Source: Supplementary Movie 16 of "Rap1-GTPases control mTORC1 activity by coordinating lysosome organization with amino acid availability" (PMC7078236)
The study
The authors change Rap1 levels or activity in cultured human cells, withdraw amino acids, and examine lysosomes, the actin cytoskeleton and signalling by the growth kinase mTORC1, which is activated on lysosomes.

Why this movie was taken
It tests whether actin has a part in where lysosomes sit during amino acid starvation. Live U2OS cells are filmed first without amino acids, then after adding latrunculin A (LatA), which blocks actin polymerisation (0.1 µM in the matching still-image experiment). The single grey channel is most likely LAMP1-mCherry, a lysosome marker; the movie's own legend was not available to confirm this. Single panel, Nikon Eclipse Ti fluorescence microscope, 60x oil objective. The printed clock gives minutes of starvation ("-AA"), starting at 150, then restarts as minutes in LatA ("+LatA"), ending at 30. There are 90 frames; the interval is not stated, but about 1 min would fit. The white box in the first frame is probably a scale bar (10 µm in related movies; not confirmed here).

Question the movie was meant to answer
Does the distribution of lysosomes in amino acid-starved cells change when actin polymerisation is blocked, and if so, how and when?

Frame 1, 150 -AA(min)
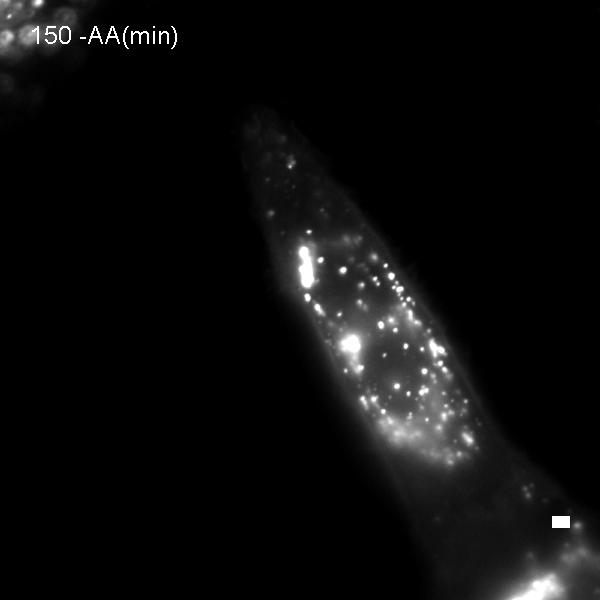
This U2OS cell is 150 minutes into amino acid starvation, and its lysosomes, most likely marked by LAMP1-mCherry in their limiting membrane, are concentrated in the cell body. Puncta and brighter clusters crowd along the flanks of darker regions that are probably the nucleus (one lobed or two), while the tapering arm holds only a few dim puncta and the broad cytoplasm at the other end is nearly empty.

Lysosomes degrade cargo and are also the platform on which amino acids activate mTORC1. In other work, kinesins carry them outward along microtubules and dynein carries them inward; starvation favours the inward position, where they meet autophagosomes while mTORC1 is low. Actin may add a second control, by tethering lysosomes, caging them or moving them through myosins. LatA will sequester actin monomers, so filaments that turn over should be lost while microtubules remain, testing whether actin helps hold this arrangement.

The largest bright masses are probably lysosomes packed too tightly to resolve, though enlarged organelles are possible. Puncta overlying the nucleus probably lie above or below it, since widefield imaging collapses depth. The diffuse glow may be out-of-focus lysosomes or LAMP1 in the secretory pathway. One frame cannot show motility, nor whether starvation produced this pattern.

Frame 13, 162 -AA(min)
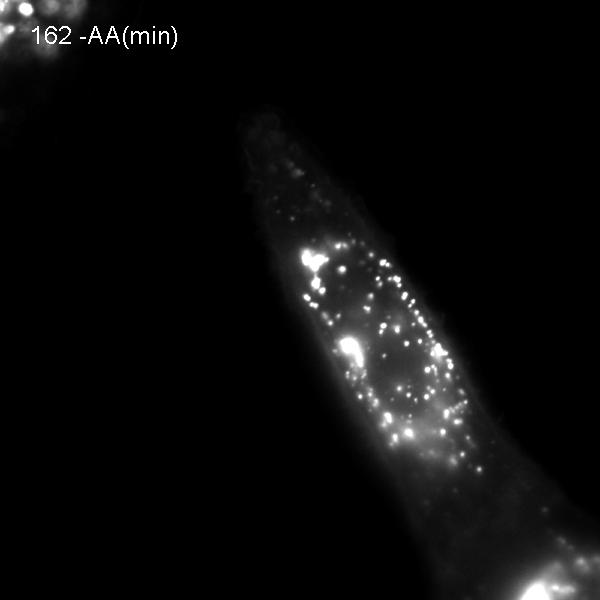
Lysosomes keep moving and regrouping during late starvation, yet their overall arrangement holds: over these 12 minutes they stay around the presumed nucleus, and the arm and opposite cytoplasm remain sparse. This gives a pre-drug baseline in the same cell.

The rod-shaped mass nearest the arm separates into rounded bodies within about 4 minutes, then regroups into a compact, branched cluster with smaller bodies trailing from it. That supports a cluster of separate lysosomes over one enlarged organelle, although fusion cannot be excluded. The second large cluster lengthens but hardly moves, and many puncta overlying the nucleus also stay nearly in place, so mobility differs between lysosomes. Probably short microtubule-based runs are balanced by tethering or confinement; actin could contribute to either, but nothing here tests it yet.

At the nuclear end away from the arm, the diffuse glow gives way to discrete puncta. Lysosomes may have gathered there or moved into focus, so this does not establish new lysosome formation.

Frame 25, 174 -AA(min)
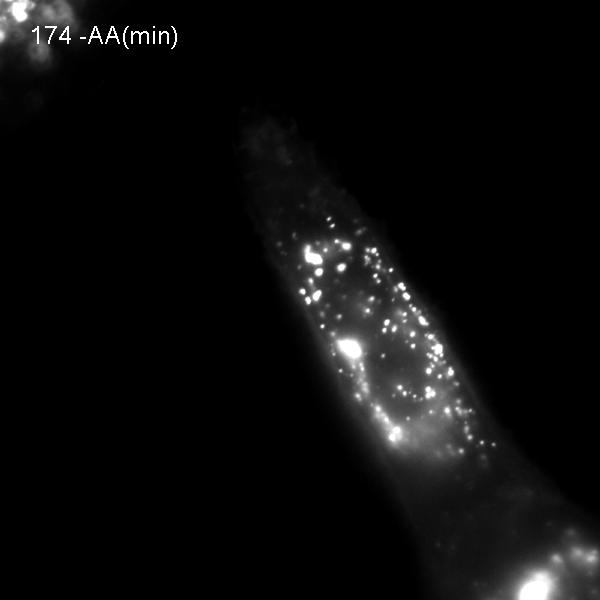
The starved cell draws its lysosomes in a little further while local reshuffling continues, so over these 24 minutes the baseline runs inward. The arm's share of lysosome signal falls from about 5% at the start to 2-3%, and the opposite cytoplasm also thins, from roughly 7-9% to 4%, while the puncta around the presumed nucleus do not decline. This agrees with inward movement during amino acid loss in other work, including U2OS cells (PMC12849086), though a focus change could hide some small peripheral bodies.

The cluster nearest the arm partly splits by about 166 minutes, draws together by 168, then becomes a smaller compact mass with separate round bodies beside it. This repeated exchange further supports loosely associated lysosomes. The second large cluster stays anchored but loses its thick tail, while puncta between it and the far end of the nucleus line up along the flank. Such a file probably reflects transport along a microtubule bundle, or confinement between nucleus and cell edge; without a cytoskeletal marker, neither is shown.

A few puncta sit just beyond the nuclear end by 174 minutes, so outward excursions still occur. Elsewhere at that end discrete puncta thin out and leave diffuse glow, making the earlier gain there look like reversible movement or focus change rather than new lysosomes.

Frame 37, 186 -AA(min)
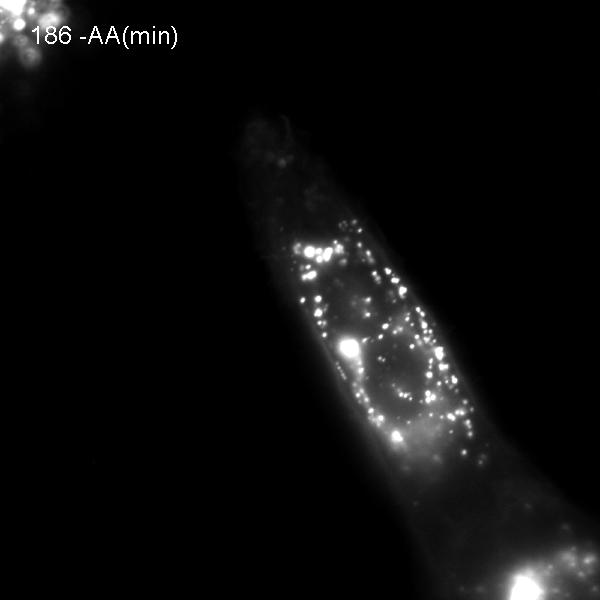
The starved cell keeps its lysosomes around the presumed nucleus and the arm reaches its emptiest state, holding only 1-2% of the lysosome signal by 186 minutes. Over these 36 minutes without drug the net trend has therefore been inward, although a few puncta remain just beyond the opposite nuclear end. Any later outward shift must exceed this continual local traffic.

The cluster nearest the arm extends along the nuclear flank by 176 minutes, resolves into separate round bodies over 178-182, then lines up across that end of the nucleus by 186. Its members probably loosen and reattach as motor pulling competes with tethering. The second cluster stays anchored but changes from wedge-shaped to rounder by 186, suggesting a more stable hub, possibly near the microtubule-organizing centre, which is unmarked here. The file along the nuclear flank persists as separate puncta, and the arc overlying the nucleus barely moves, so some lysosomes are strongly confined.

Some bodies in the neighbouring cell look like rings, as they did from the start of filming. A limiting-membrane marker such as LAMP1 would give rings, though defocus can also produce them.

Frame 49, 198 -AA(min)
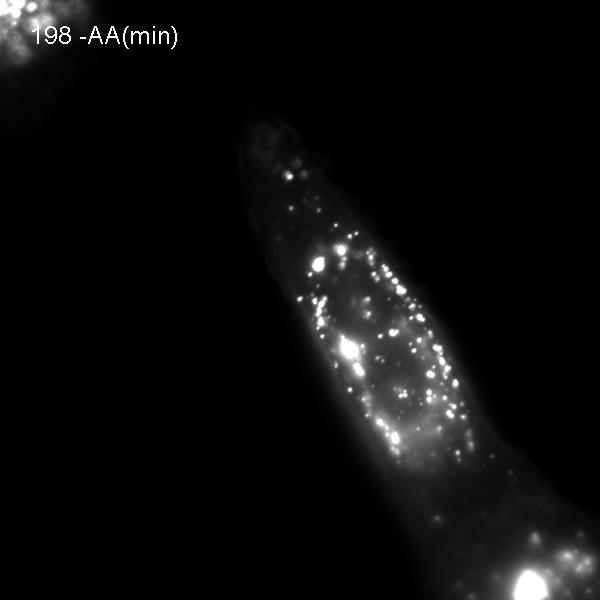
The starved cell now sends a few lysosomes outward before any drug is added, reversing the earlier inward trend in the arm, while most stay around the presumed nucleus. One bright body appears just beyond the arm-side cluster by 188 minutes, pauses around 190-192, then continues to just past the middle of the arm by 198, where it meets dimmer round bodies. Its identity from frame to frame is likely but not certain. This stop-and-go path probably reflects kinesin-driven microtubule runs interrupted by pauses or tethering. Smaller puncta also enter the arm, whose share of lysosome signal rises from about 1% to 6-7%, and a few appear in the opposite cytoplasm, so starvation favours the central position without blocking outward transport.

The arm-side cluster compacts into one large mass with a looser group beside it by 190, and these separate into two main bodies by 198; the outward body may have come from it. The anchored hub draws a tail that resolves into a separate body beside it on the flank.

The 48-minute baseline therefore includes spontaneous arm entry, so a few peripheral lysosomes after LatA would not by themselves show an actin effect.

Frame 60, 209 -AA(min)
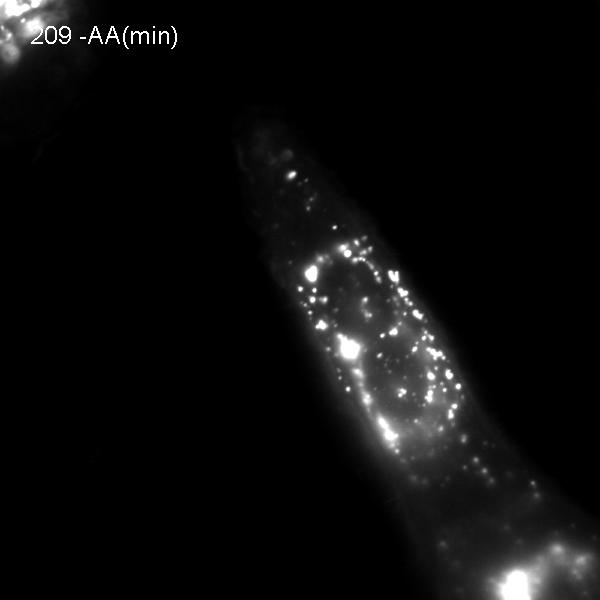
The starved cell keeps most lysosomes around the presumed nucleus, but now moves them both outward and inward in the arm. The bright body in mid-arm retreats toward the nucleus from 200 minutes and is lost by about 205; a bright body, the same or another, runs back out to mid-arm over 207-209. Such reversals suggest kinesin and dynein alternating on arm microtubules, so entry by these bright bodies need not be lasting. A dimmer round body, however, sits nearer the tip throughout, so long residence in the outer arm also occurs while actin is intact.

More puncta string out beyond the opposite nuclear end, but this only restores the distribution to about its width at 150 minutes. Of the two arm-side bodies, one loosens into a row along the nuclear edge by 202-204, while the other slides along the flank and back, staying together.

The hub stays at the notch between the two dark lobes, a plausible centrosome site, although none is marked. The body beside it joins the flank file, whose far end compacts. This 59-minute baseline thus combines a stable hub with reversible traffic: periphery first thinning, then refilling, with no net outward spread.

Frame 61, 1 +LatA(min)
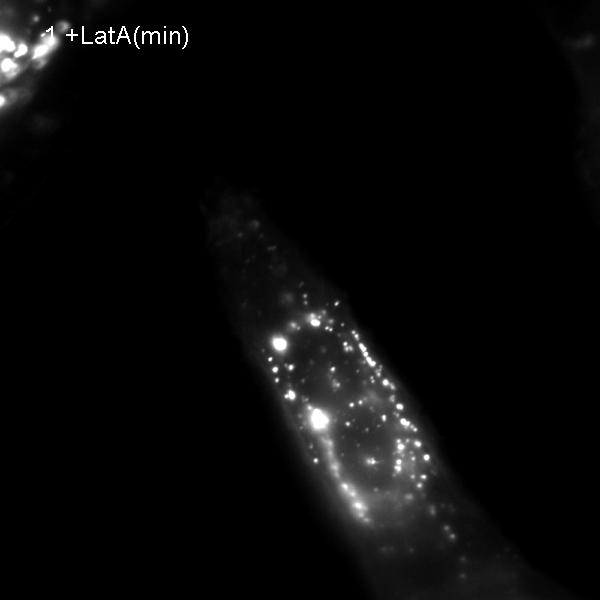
One minute after LatA, the starved cell still holds its lysosomes around the presumed nucleus, so actin block has produced no clear redistribution yet. The whole cell is displaced with its internal layout intact, which fits a stage shift during drug addition rather than migration. The hub remains at the notch between the dark lobes, the arm-side body keeps its place but looks rounder, and puncta overlying the nucleus largely keep their pattern.

Small differences stay within baseline traffic: the bright arm body is gone, leaving only faint puncta there, while lysosomes on the flank opposite the hub form a tighter line. The file below the hub looks fainter and more even, though a focus change could do this.

LatA must enter and filaments must turn over before actin is substantially lost, so this is probably close to the pre-drug state. The clock restart also hides the exact gap since 209 minutes, so none of these changes can be assigned to LatA.

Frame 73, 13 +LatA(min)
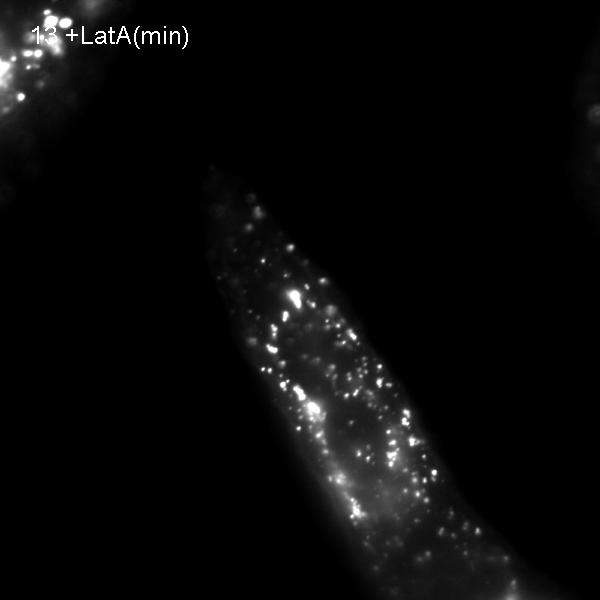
Lysosomes in the starved cell now move more and spread outward, the first changes after LatA that exceed baseline traffic. Their typical minute-to-minute displacement, steady for the whole hour before the drug, is rising by 4-5 minutes and has about doubled by 10-13. Even puncta overlying the nucleus, which had barely moved, now shift. Several puncta are in the arm by 5-7 minutes, and by 13 they extend nearly to its tip, with 10-13% of the lysosome signal there against at most 7% before LatA. Puncta in the opposite cytoplasm also become more numerous, mainly from about 9 minutes, but stay near the top of their earlier range. Most lysosomes still surround the presumed nucleus.

The arm-side body shifts armward and is joined by other clusters by 3 minutes; a compact body lies alone in the arm base at 4, then one sits at the nuclear tip from 5. The tight line on the flank opposite the hub scatters from about 5 minutes, and the flank file beside the hub breaks into separate puncta. The hub stays anchored but is smaller and elongated by 13.

Losing actin probably weakens tethering or caging, which would explain freer movement in place as well as kinesin carrying lysosomes outward on surviving microtubules. Medium addition and focus change remain alternatives, and actin loss itself is unmarked.

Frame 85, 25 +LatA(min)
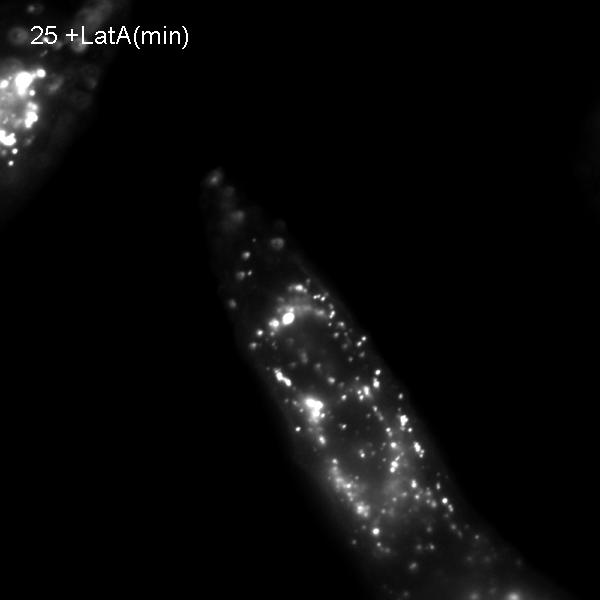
The starved cell now holds its LatA-associated spread rather than extending it: lysosomes stay in the arm and the opposite cytoplasm, while many still surround the presumed nucleus. Minute-to-minute movement also stays about twice the pre-drug level, so the drug-associated state combines freer movement with a new, wider balance.

A round body, probably the one that has been working slowly along the arm's margin, reaches the very tip by 15 minutes, and one remains there through 25. A dimmer body had also lingered in the outer arm before LatA, but not at the extreme tip. Lasting occupancy there could reflect outward delivery with weaker inward return or capture at microtubule ends, although exchange between similar lysosomes, or a membrane bulge at an edge weakened by actin loss, cannot be excluded.

Central regrouping also continues without normal actin assembly. The arm-side body moves back against the nucleus by 17-19 minutes, and puncta form an arc around that end by 25. The hub stays at the notch, and the flank file beside it re-forms around 17-23 before loosening. Dynein and microtubules probably maintain this order, so actin appears to limit dispersal rather than provide the only anchor.

The neighbour's bright lysosomes also shift toward its visible edge, with faint rings farther out, though focus may contribute. Neither cell collapses, so gross shrinkage does not explain the redistribution.

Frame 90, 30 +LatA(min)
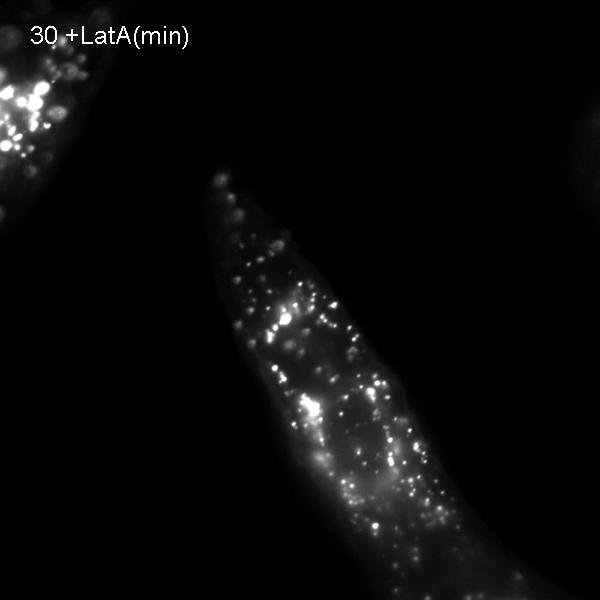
The starved cell puts more lysosomes into the base of the arm in the last minutes of LatA, while the opposite cytoplasm thins back toward its pre-drug level, so the peripheral pool shifts between ends rather than growing overall. The arc at the arm-side nuclear end breaks up from about 26 minutes, and by 28-30 many small puncta lie between it and the mid-arm, probably released from that group and carried out on microtubules. The tip stays occupied throughout.

The hub remains at the notch, while the flank file beside it thins. The neighbour's packed mass also opens into distinct round bodies and rings nearer its edge, although focus may add to their apparent size.

Overall, lysosomes begin to move more freely and spread within about 4-13 minutes of LatA, shifting from mostly perinuclear to partly dispersed while a central population persists. In another drug-free starved culture from the same study, lysosomes gather further over comparable hours, which makes simple continuation of the starvation response an unlikely cause. Actin therefore probably helps confine or tether lysosomes during starvation, with microtubule motors maintaining the rest. Without a vehicle control or actin marker here, an effect of the medium addition cannot be excluded.

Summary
Lysosome position in this starved U2OS cell probably reflects a balance between microtubule motors pulling outward or inward and tethers or barriers that hold lysosomes in place. From 150 to 209 minutes without amino acids, lysosomes (most likely LAMP1-marked) stay mainly around the presumed nucleus. The periphery first thins, with the arm emptiest at about 186 minutes, then refills: between 188 and 209 minutes bright bodies run to about mid-arm and at least one returns. The distribution ends no wider than it began. The arm-side cluster repeatedly splits and regroups, while a hub stays at the notch between the two dark nuclear lobes.

One minute after LatA the layout is nearly unchanged. From about 4-5 minutes lysosomes move farther from one minute to the next, reaching about twice the steady pre-drug level by 10-13 minutes. Several enter the arm by 5-7 minutes and by 13 they extend nearly to its tip, which is occupied from 15. The arm's share of lysosome signal rises from 1-7% before the drug to about 7-14% from 7 minutes onward. The opposite cytoplasm gains only modestly and thins again by 28-30. The hub and many perinuclear lysosomes remain, so actin probably restrains movement and dispersal while microtubules and dynein maintain the central population.

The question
Yes, the distribution changes: after LatA, lysosomes shift from mostly perinuclear to partly dispersed. The change starts at about 4-7 minutes, is clear by 13 and persists to 30, chiefly in the arm. Comparing 150, 186 and 209 minutes of starvation with 13 and 30 minutes of LatA shows it best.

Continued drift is an unlikely explanation: this cell showed no net outward spread in the hour before LatA, and in another drug-free starved culture of the study, filmed from 10 to 217 minutes, lysosomes of the two cells measured gather progressively. Other work also links actin to this restraint: depleting regulators such as filamin A or fascin-2 moves late endosomes and lysosomes toward protrusions (PMC12896057). Still, essentially one cell is followed, with no vehicle control or actin marker, and medium addition and a stage shift coincide with treatment. The timing supports an actin effect but does not prove one, and the movie cannot show whether tethering, caging or myosin transport is involved.

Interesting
1. The hub keeps its place at the nuclear notch before and after LatA, although it becomes smaller and elongated, while other clusters loosen. It may be a dynein-held group at the centrosome that does not depend on dynamic actin. I am confident that it persists, but its identity is a guess. Co-imaging a centrosome marker, then adding nocodazole or inhibiting dynein, would test this.

2. Round, sometimes ring-like bodies become prominent in the outer arm and the neighbouring cell late in LatA. Lysosomes may be swelling or fusing, or failing to divide without actin; in other work, the actin-binding protein nexilin is needed for their fission, and its loss enlarges them (PMC12896057). Confidence is low, because defocus enlarges bodies, and rings in the neighbour and a dimmer round body in the arm were present before LatA. Confocal stacks with a loaded lumenal dye and a vehicle control would measure volume and fusion.

3. Minute-to-minute movement roughly doubles after LatA, even among lysosomes overlying the nucleus that had barely moved for an hour, and it rises as the spread begins. This suggests that actin confines lysosomes throughout the cell body, with dispersal following from release, rather than only blocking entry to the arm. Confidence is high that movement increases and moderate that lost confinement is the reason, since small changes of cell shape or height could contribute. Fast confocal tracking with labelled actin, comparing LatA with vehicle in the same starved cells, would separate freed diffusion from motor runs.

